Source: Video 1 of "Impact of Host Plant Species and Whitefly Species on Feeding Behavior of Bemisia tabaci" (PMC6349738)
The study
The authors use the electrical penetration graph (EPG) to record how whiteflies of several cryptic Bemisia tabaci species feed on cassava and other crops. An insect glued to a fine wire completes a circuit when its stylet enters the plant, and voltage fluctuations are recorded. They also compare two tether wires, 2.5 µm platinum and 12.5 µm gold.

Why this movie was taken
It belongs to the wire comparison. On-screen labels give Bemisia tabaci SSA1-SG3 (a cassava-colonizing whitefly), 12.5 µm gold wire, IITA Tanzania, 22/06/2017. Left panel: EPG trace, voltage (-6 to +6 V) against time in seconds; the axis in the last frame covers about 4475 to 4481 s. Right panel: microscope camera view of the tethered adult on a leaf, probably the underside of a cassava leaf as in the wire comparison. No fluorescent marker; no scale bar visible. The opening frame is black. Playback speed, and whether other segments or wires are shown, are not stated.

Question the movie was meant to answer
How does a whitefly tethered to this wire move and behave on the leaf, and what does the EPG trace show at the same time?

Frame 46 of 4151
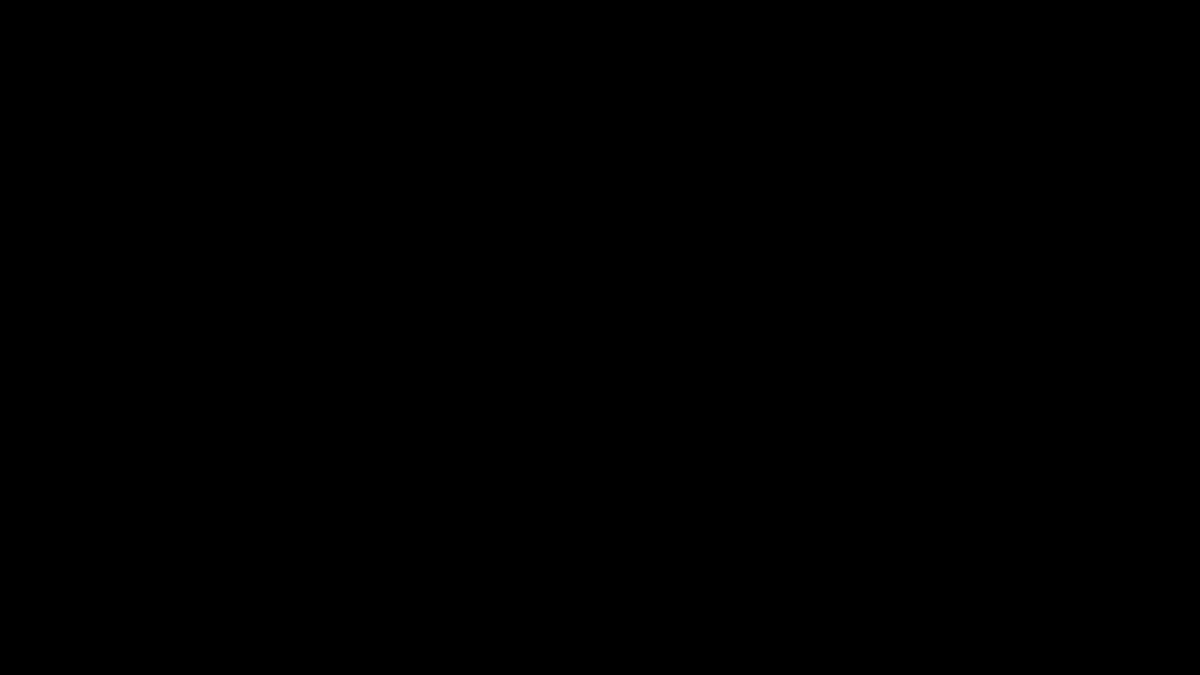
The system is an adult whitefly, Bemisia tabaci SSA1-SG3, coupled to a leaf, probably cassava, by its own mouthparts. From other work, the whitefly feeds through a fine stylet bundle: paired mandibular stylets support two maxillary stylets, which interlock to form a food canal and a salivary canal. The insect taps the surface with its labium, then threads the bundle mostly between epidermal and mesophyll cells, secreting saliva on the way, until it reaches a sieve element. There it salivates into the phloem and takes up sap, which the plant's turgor helps to push into the food canal.

Stylet insertion also closes the EPG circuit, because the insect, its fluid-filled canals and the plant all conduct. Voltage then reflects changing resistance along this path plus potentials generated in it, such as the membrane potential of a punctured cell. Without insertion, the trace should stay near baseline. The opening title announces a 2.5 µm platinum tether, the thinner of the two wires the study compares; the other is 12.5 µm gold. The comparison asks whether a tethered whitefly can still walk, settle and probe normally.

After the title the frame is entirely black, with neither insect nor trace visible, so it cannot tell us whether the whitefly is walking, resting or probing.

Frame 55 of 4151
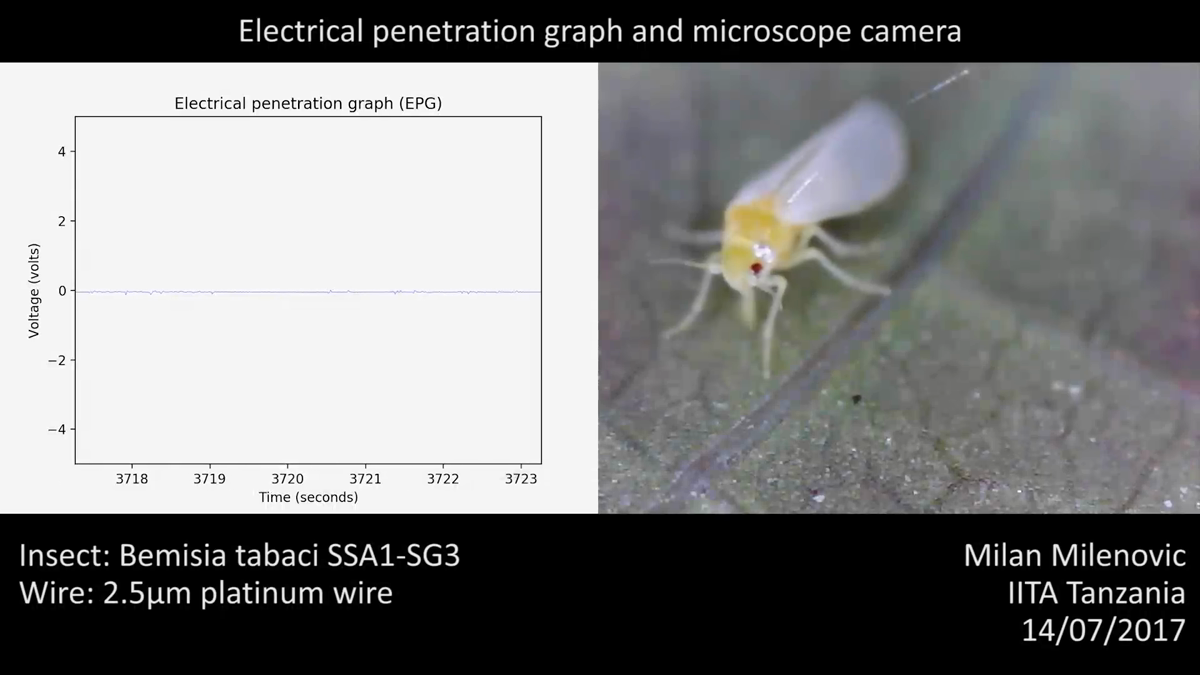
The whitefly is standing on the leaf and is probably not probing. Its legs are spread and its wings folded over the abdomen, while the EPG holds near 0 V with only tiny blips, as expected when no stylet bridges insect and plant. A pale projection below the head is probably the labium, the sheath that guides the stylets, but its contact with the leaf cannot be resolved. The blips, under 0.1 V, could be slight shifts in leg or labial contact, or electrical noise. The insect keeps its stance as the trace advances by about 0.2 s, too briefly to judge its mobility.

The whitefly stands beside what looks like a leaf vein, where the phloem it feeds on would run, though standing there does not show that it has chosen a feeding site. The clock reads about 3723 s, roughly an hour in if it counts from the recording's start.

The tether here is the 2.5 µm platinum wire, so this segment shows behaviour on the thinner of the two wires.

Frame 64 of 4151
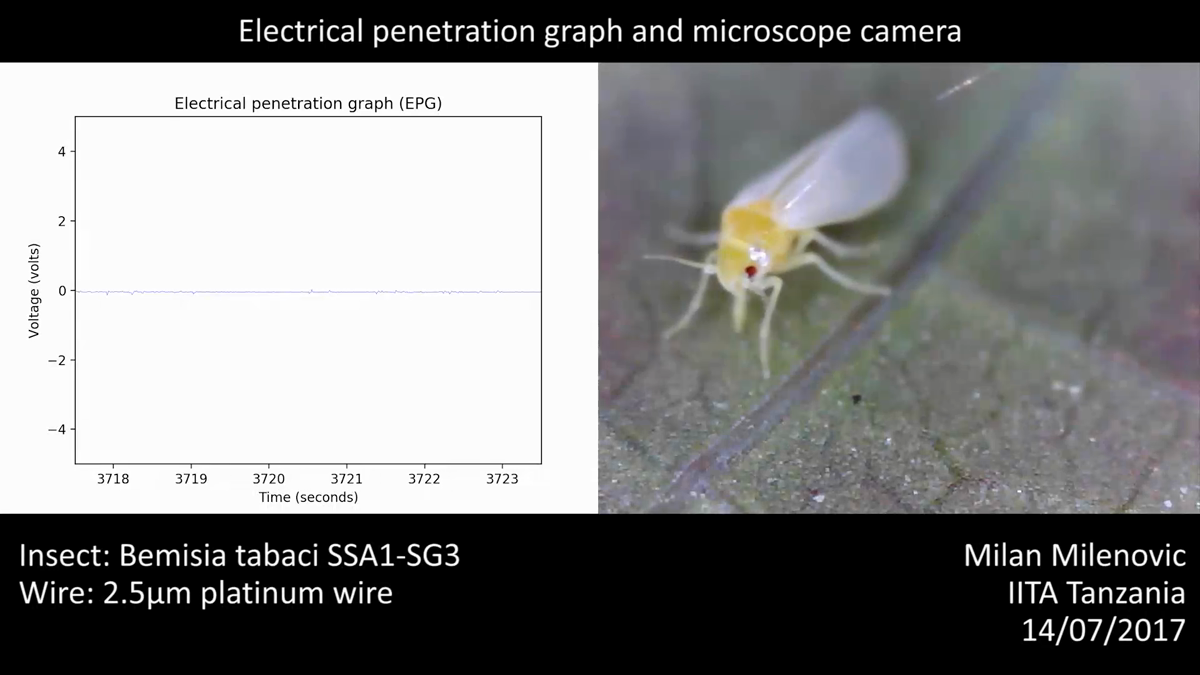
The whitefly leans its head and thorax slightly forward and sideways over planted feet, and its labium swings with them. The visible leg tips stay where they were while the eye shifts a little and the labial tip shifts further, so the labium probably also pivots at its base. A tip that moves this freely is hard to reconcile with stylets anchored in the leaf, and the EPG stays near 0 V, with no jump like the one expected when insertion closes the circuit. Both strengthen the earlier reading that the insect is not probing.

The movement could be part of testing the surface: in other work, the labial tip of *B. tabaci* carries mechano- and chemosensory sensilla, and the insect rubs or taps the leaf before inserting its stylets. It could equally be a postural sway. The glint on the wire also shifts, so a tug from the tether is possible, but the feet hold their grip. The trace advances only about 0.25 s, so this is not yet evidence of walking or site choice.

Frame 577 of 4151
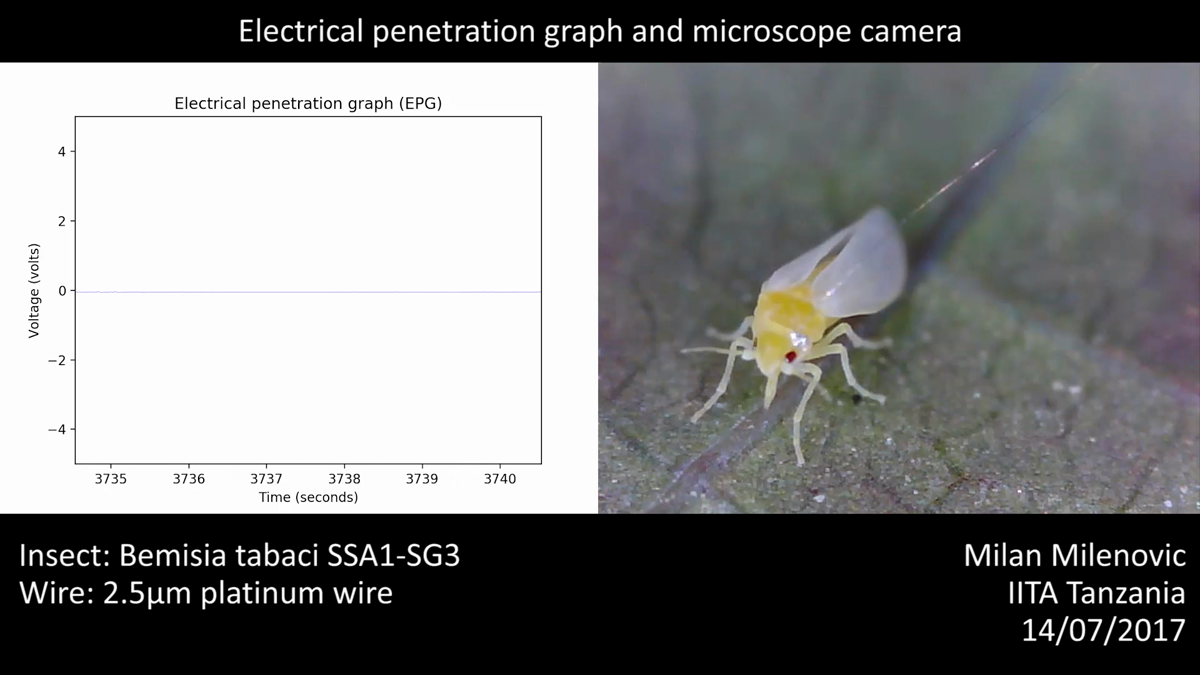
The whitefly walks forward a little under half a body length, then stops astride the leaf vein, still apparently not probing. Its feet take new positions and its body swings to one side and back as it advances past a fixed speck on the leaf. By about 3736 s it has settled into a stance it then holds for the remaining 4 to 5 s. The thin platinum tether therefore permits stepping and turning, though a pull from the wire could still influence its path or stopping place.

Small EPG blips of up to about 0.1 V accompany the walk. The last clear one comes at about 3733 s, some 3 s before the body is still, so the blips do not simply mirror body movement. Brief changes in leg or labial contact remain plausible, because the blips belong to the walk and not to the rest that follows, but which contact makes them is unknown.

The labium now points down over the vein, but no voltage jump marks stylet entry. The whitefly may be testing the surface or simply resting; a pause on the vein does not show that it has detected phloem.

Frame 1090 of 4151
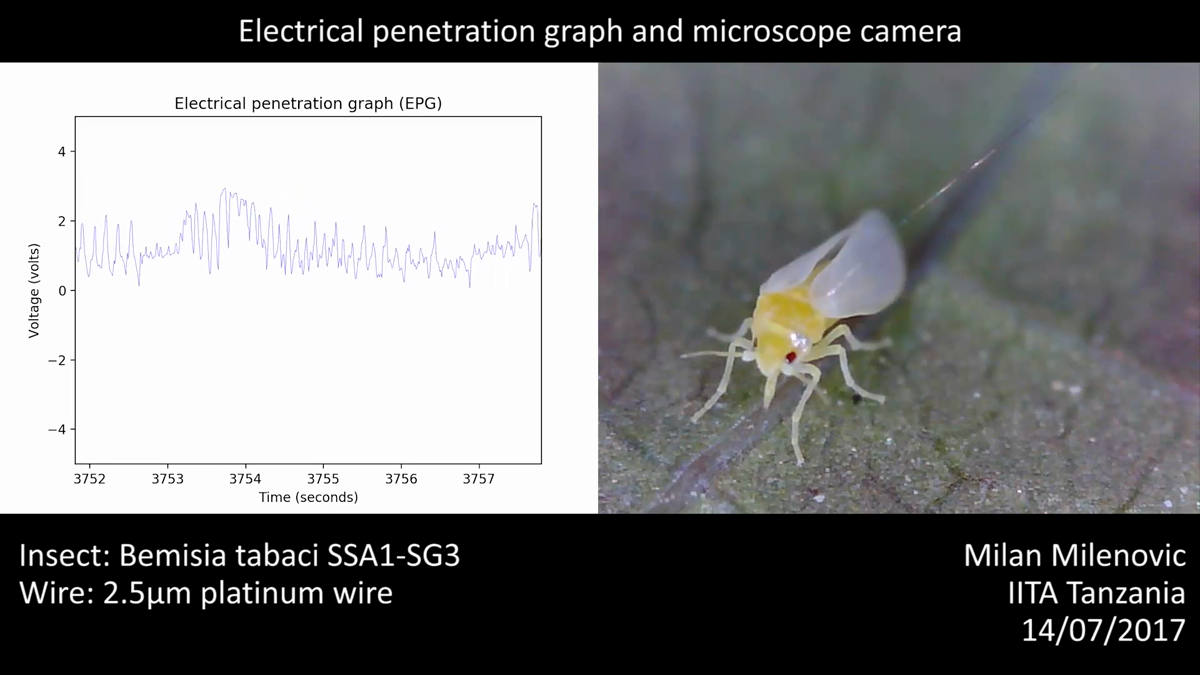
The whitefly has begun to probe, about 8 s after settling on the vein. The EPG stays flat until about 3744.3 s, spikes once to 2 V and falls back, then climbs within a second or so into oscillations of five to six per second reaching 3 V. The single spike may be a first brief wet contact before the stylets engage.

The feet, head and labium hold their positions throughout. The work is therefore probably done by the stylets, too fine to see here, sliding within the labium and secreting saliva. The large, irregular waves resemble the early pathway phase described in other whitefly recordings, where conductance changes as stylets move and salivary sheath forms. A slower cycle rides under the fast one: the voltage swells to about 3 V near 3749 s, again near 3754 s, and starts a third swell near 3757.5 s, with lower, smaller waves near 1 V in between. Repeated bouts of salivation or stylet advance could produce this; a single steady decline as saliva gels would not.

The earlier pause now looks like preparation for probing rather than simple rest. Nothing here shows phloem contact, but the platinum tether permits probing.

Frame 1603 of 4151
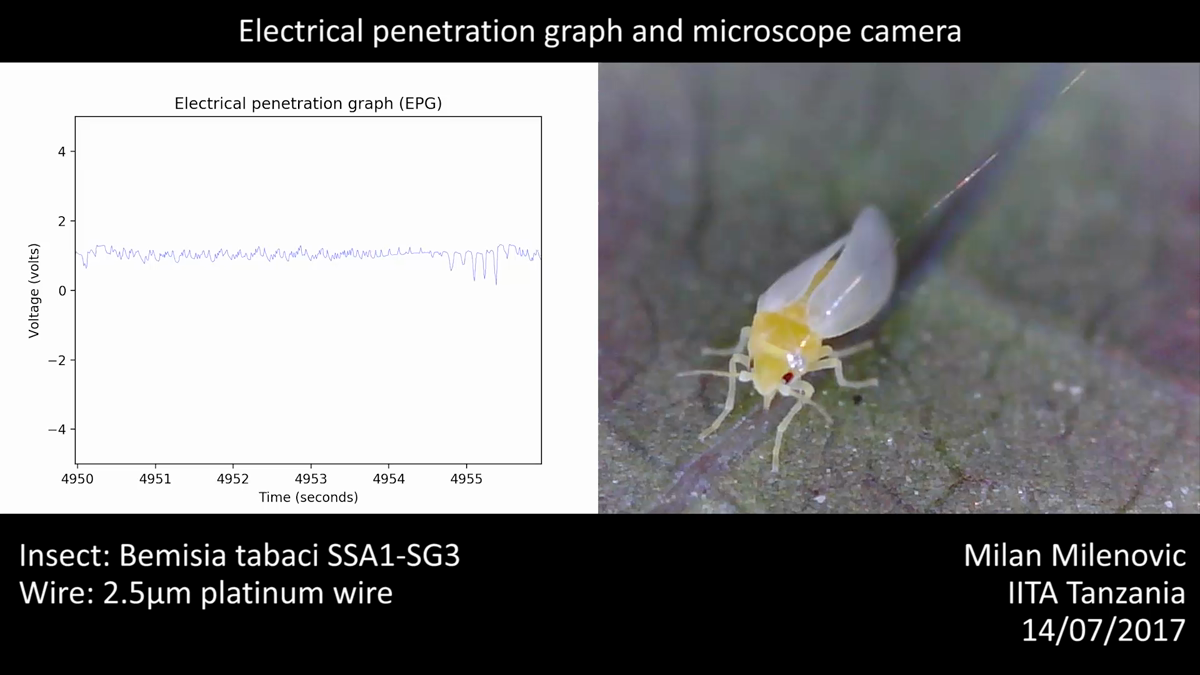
The whitefly stays anchored by its probe for about 20 minutes of clock time, shown speeded up, and probably drives its stylets deeper. Its labial tip remains fixed on the vein while its head sinks steadily toward it, by about a tenth of body length, so the exposed labium shortens. This fits stylets advancing as the labium folds or retracts. The feet make only small adjustments.

The pathway-like waves swell again near 3758 and 3761 s, then shrink to below 2 V by about 3800 s. Fairly regular oscillations near 1 V, about five per second, follow at about 4080 to 4100 and 4380 s. They could be continued pathway work or xylem ingestion, which runs at 5 to 7 Hz in other B. tabaci recordings (PMC11369500).

The stylets probably puncture living cells repeatedly. The voltage falls from about 1 V to between -0.4 and -0.6 V at about 3963, 4567 and 4682 s, and a fourth such low level ends at about 4264 s. Each is gone in the next sampled stretch of trace, some 20 s later, so these look like brief potential drops, in which a cell's membrane potential joins the circuit. In that same work such drops are more frequent when stylets have reached deep tissue near the phloem. A sieve element is therefore possible but not shown; more punctures may fall between samples.

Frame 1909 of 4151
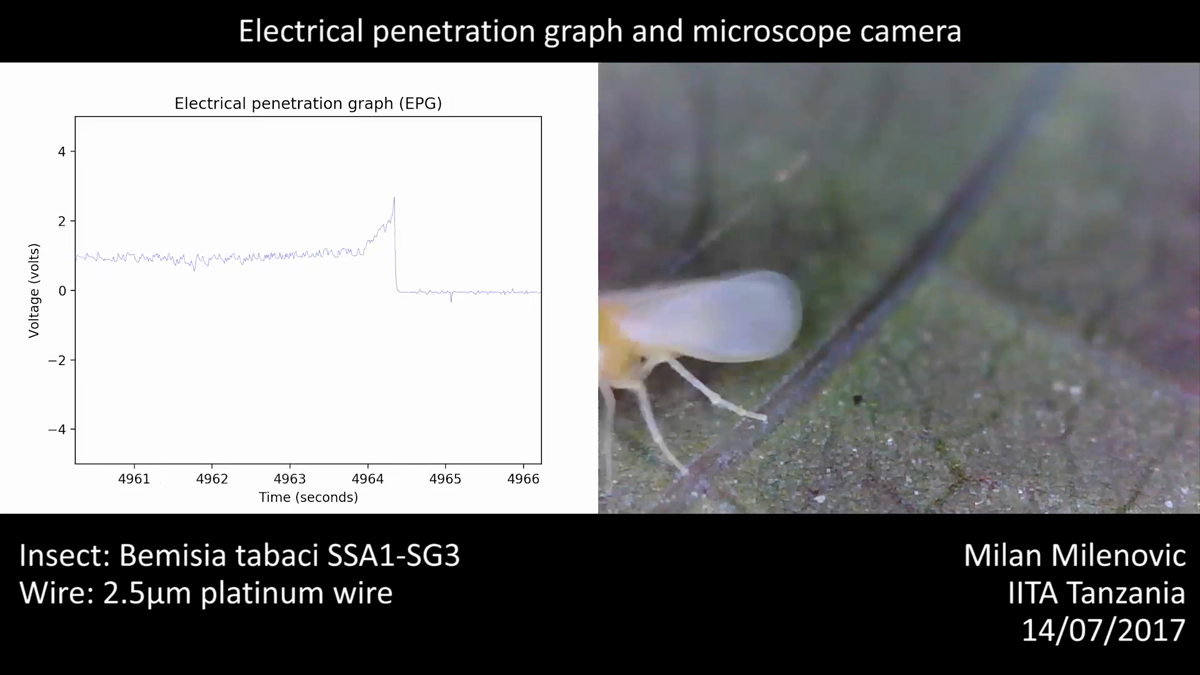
The whitefly ends its probe, pulls its stylets out of the vein and walks away. The EPG stays near 1 V, apart from brief dips near 4960 s, then climbs from about 4963.9 s to 2.7 V and collapses to 0 V at about 4964.3 s. As it peaks, the head has risen and more labium is exposed, the reverse of the earlier sinking, which supports the idea that the labium shortens as stylets advance. The collapse marks the circuit opening as the stylets lose contact with the plant. The preceding rise probably reflects changing conductance or potentials during withdrawal, but its source is unclear.

Within 2 s the insect has turned off the vein, its head already out of view, still trailing the wire. The thin platinum tether thus permits withdrawal and rapid walking after about 20 minutes of probing. Why it left is unknown: an unsuitable site, disturbance or tether pull are all possible, and no sustained phloem feeding has been demonstrated.

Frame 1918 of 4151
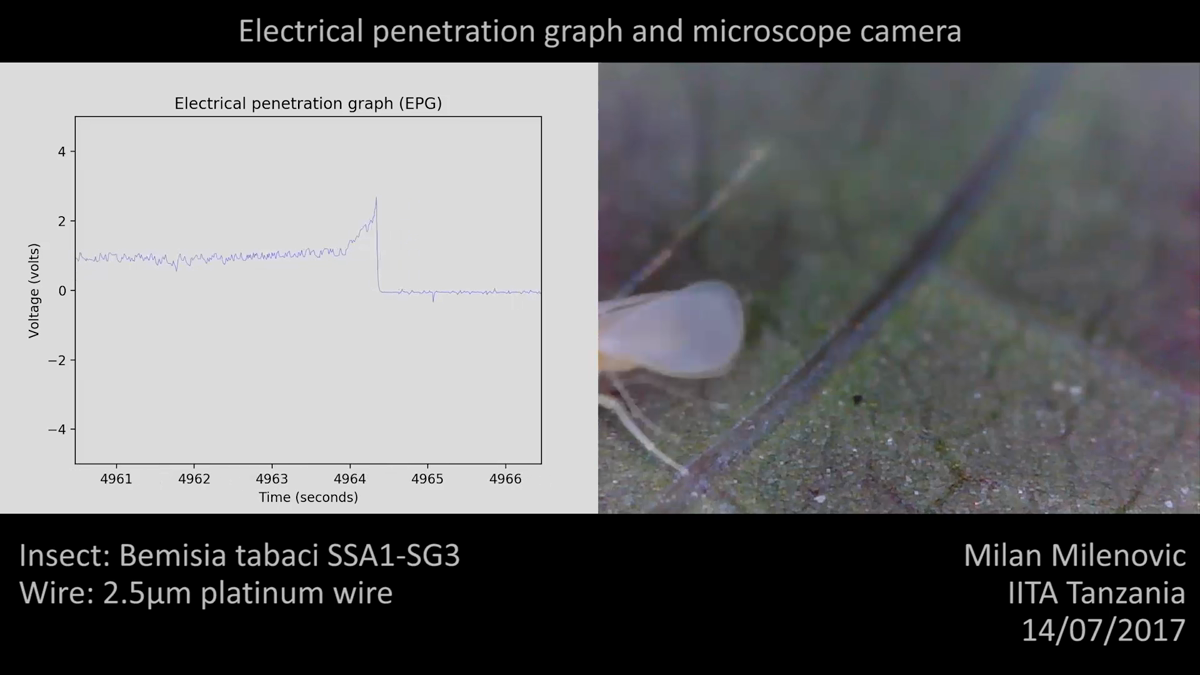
The whitefly keeps walking away from the vein it probed, with its stylets apparently still out of the leaf. In about 0.2 s of trace time its body moves forward by very roughly a fifth of its length. One foot stays gripped at the vein edge as the body passes over it, while the foot that had been planted farther along the vein lifts and blurs as it swings forward. This is stance and swing stepping, so the legs are probably driving the movement. A passive drag should also have pulled the planted foot along.

The visible part of the platinum wire trails behind and above the insect. A pull along it would oppose this advance, which makes tether pull a less likely cause of the departure, although the wire's slack cannot be judged.

The EPG stays near 0 V, so no new probe has started. The dimming is an editing fade that closes this excerpt, so where the whitefly next settles is not shown.

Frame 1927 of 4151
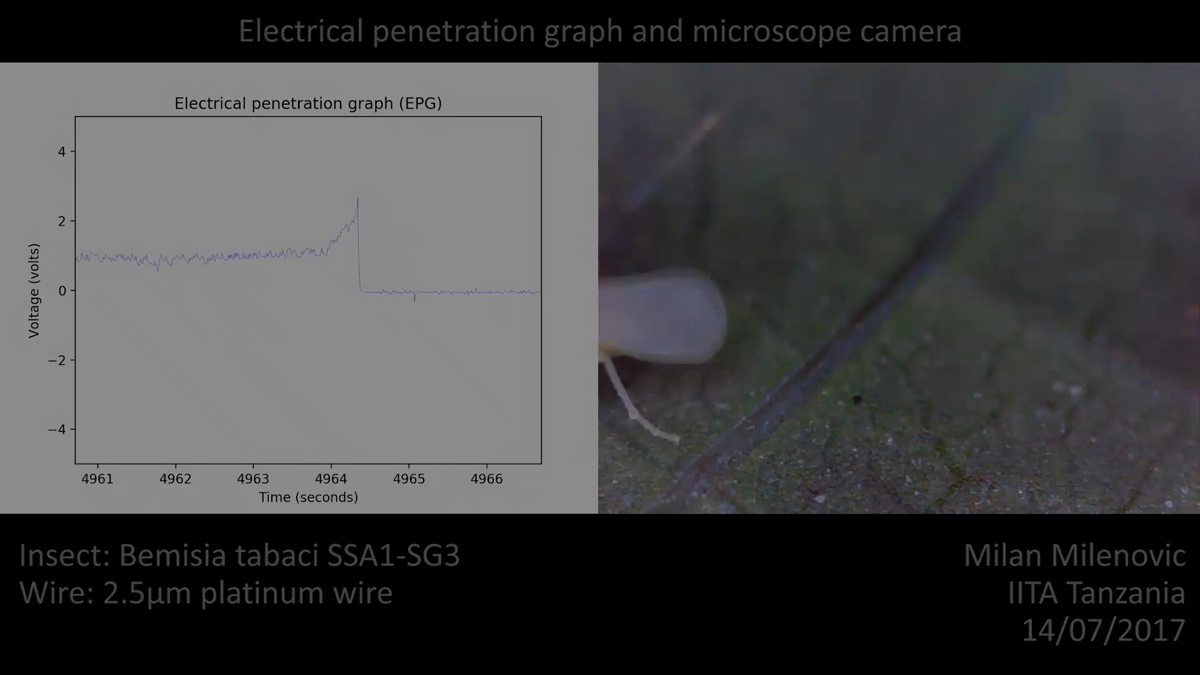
The whitefly is still leaving the probed vein and completes a step. The leg that had held the vein edge is no longer in view, so that foot has probably let go and been carried forward with the body. The hind leg that was blurred in mid-swing is now sharp, with its foot on the leaf short of the vein, near where the swing was heading, so it has probably been set down. In about 0.25 s of trace time the body moves forward and slightly sideways by roughly a tenth of its length. Swing of one leg, then release of its neighbour as it lands, fits legs that drive the walk in turn.

The EPG stays near 0 V to about 4966.7 s, so the stylets have made no new electrical contact with the plant. The visible wire segment also shifts in the direction of travel, as expected if the insect tows it, but a tether influence cannot be excluded. The fade continues, so this excerpt ends with the insect walking, not settled or probing again.

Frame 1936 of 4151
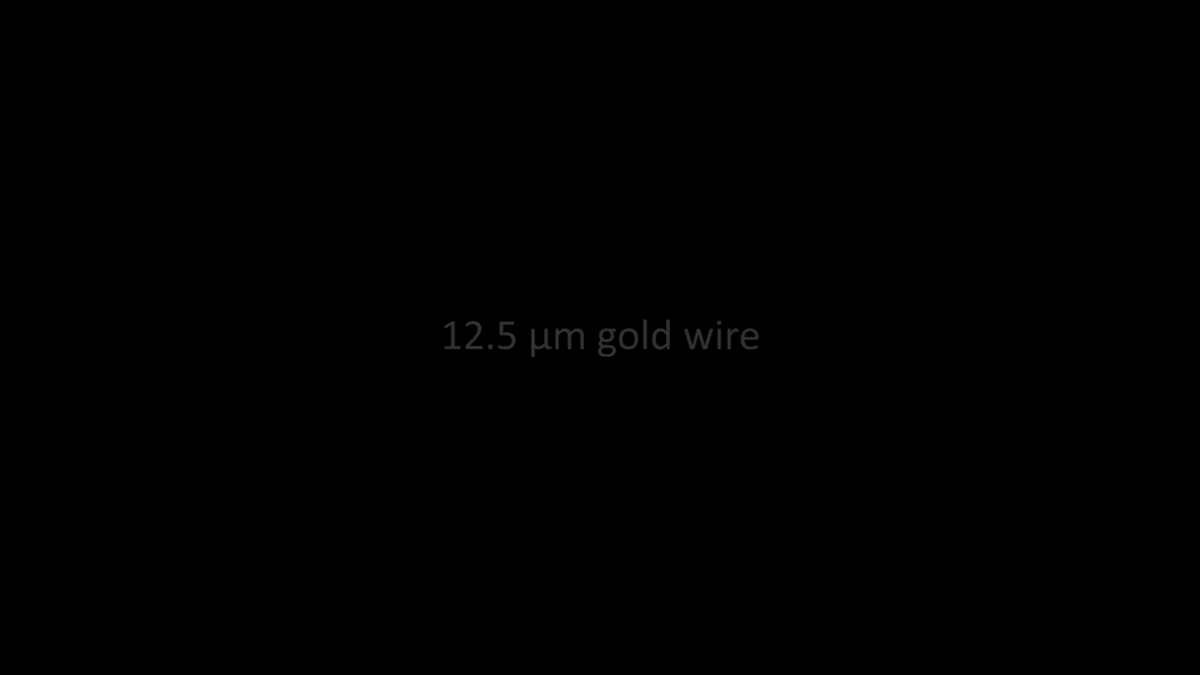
No whitefly behaviour is visible here: the platinum excerpt has ended with the insect still walking, and a title card introduces the 12.5 µm gold wire. We therefore cannot say where that whitefly settled or whether it probed again.

The change matters because the tether is a mechanical load on the insect's legs and body. Bending stiffness rises with the fourth power of diameter, so, allowing for the metals' typical elasticity, an equal length of this gold wire should be roughly 300 times stiffer and about 20 times heavier. A walking whitefly would have to push against that resistance, and load sensors in its legs could register it. Such forces might hinder turning, disturb the labium's contact with the leaf or shorten probes, but this movie has yet to show any such effect.

The platinum clip gives a reference: walking, a roughly 20-minute probe, then departure. The gold recording is dated three weeks earlier, so it is probably a different whitefly, and individual variation could explain any difference.

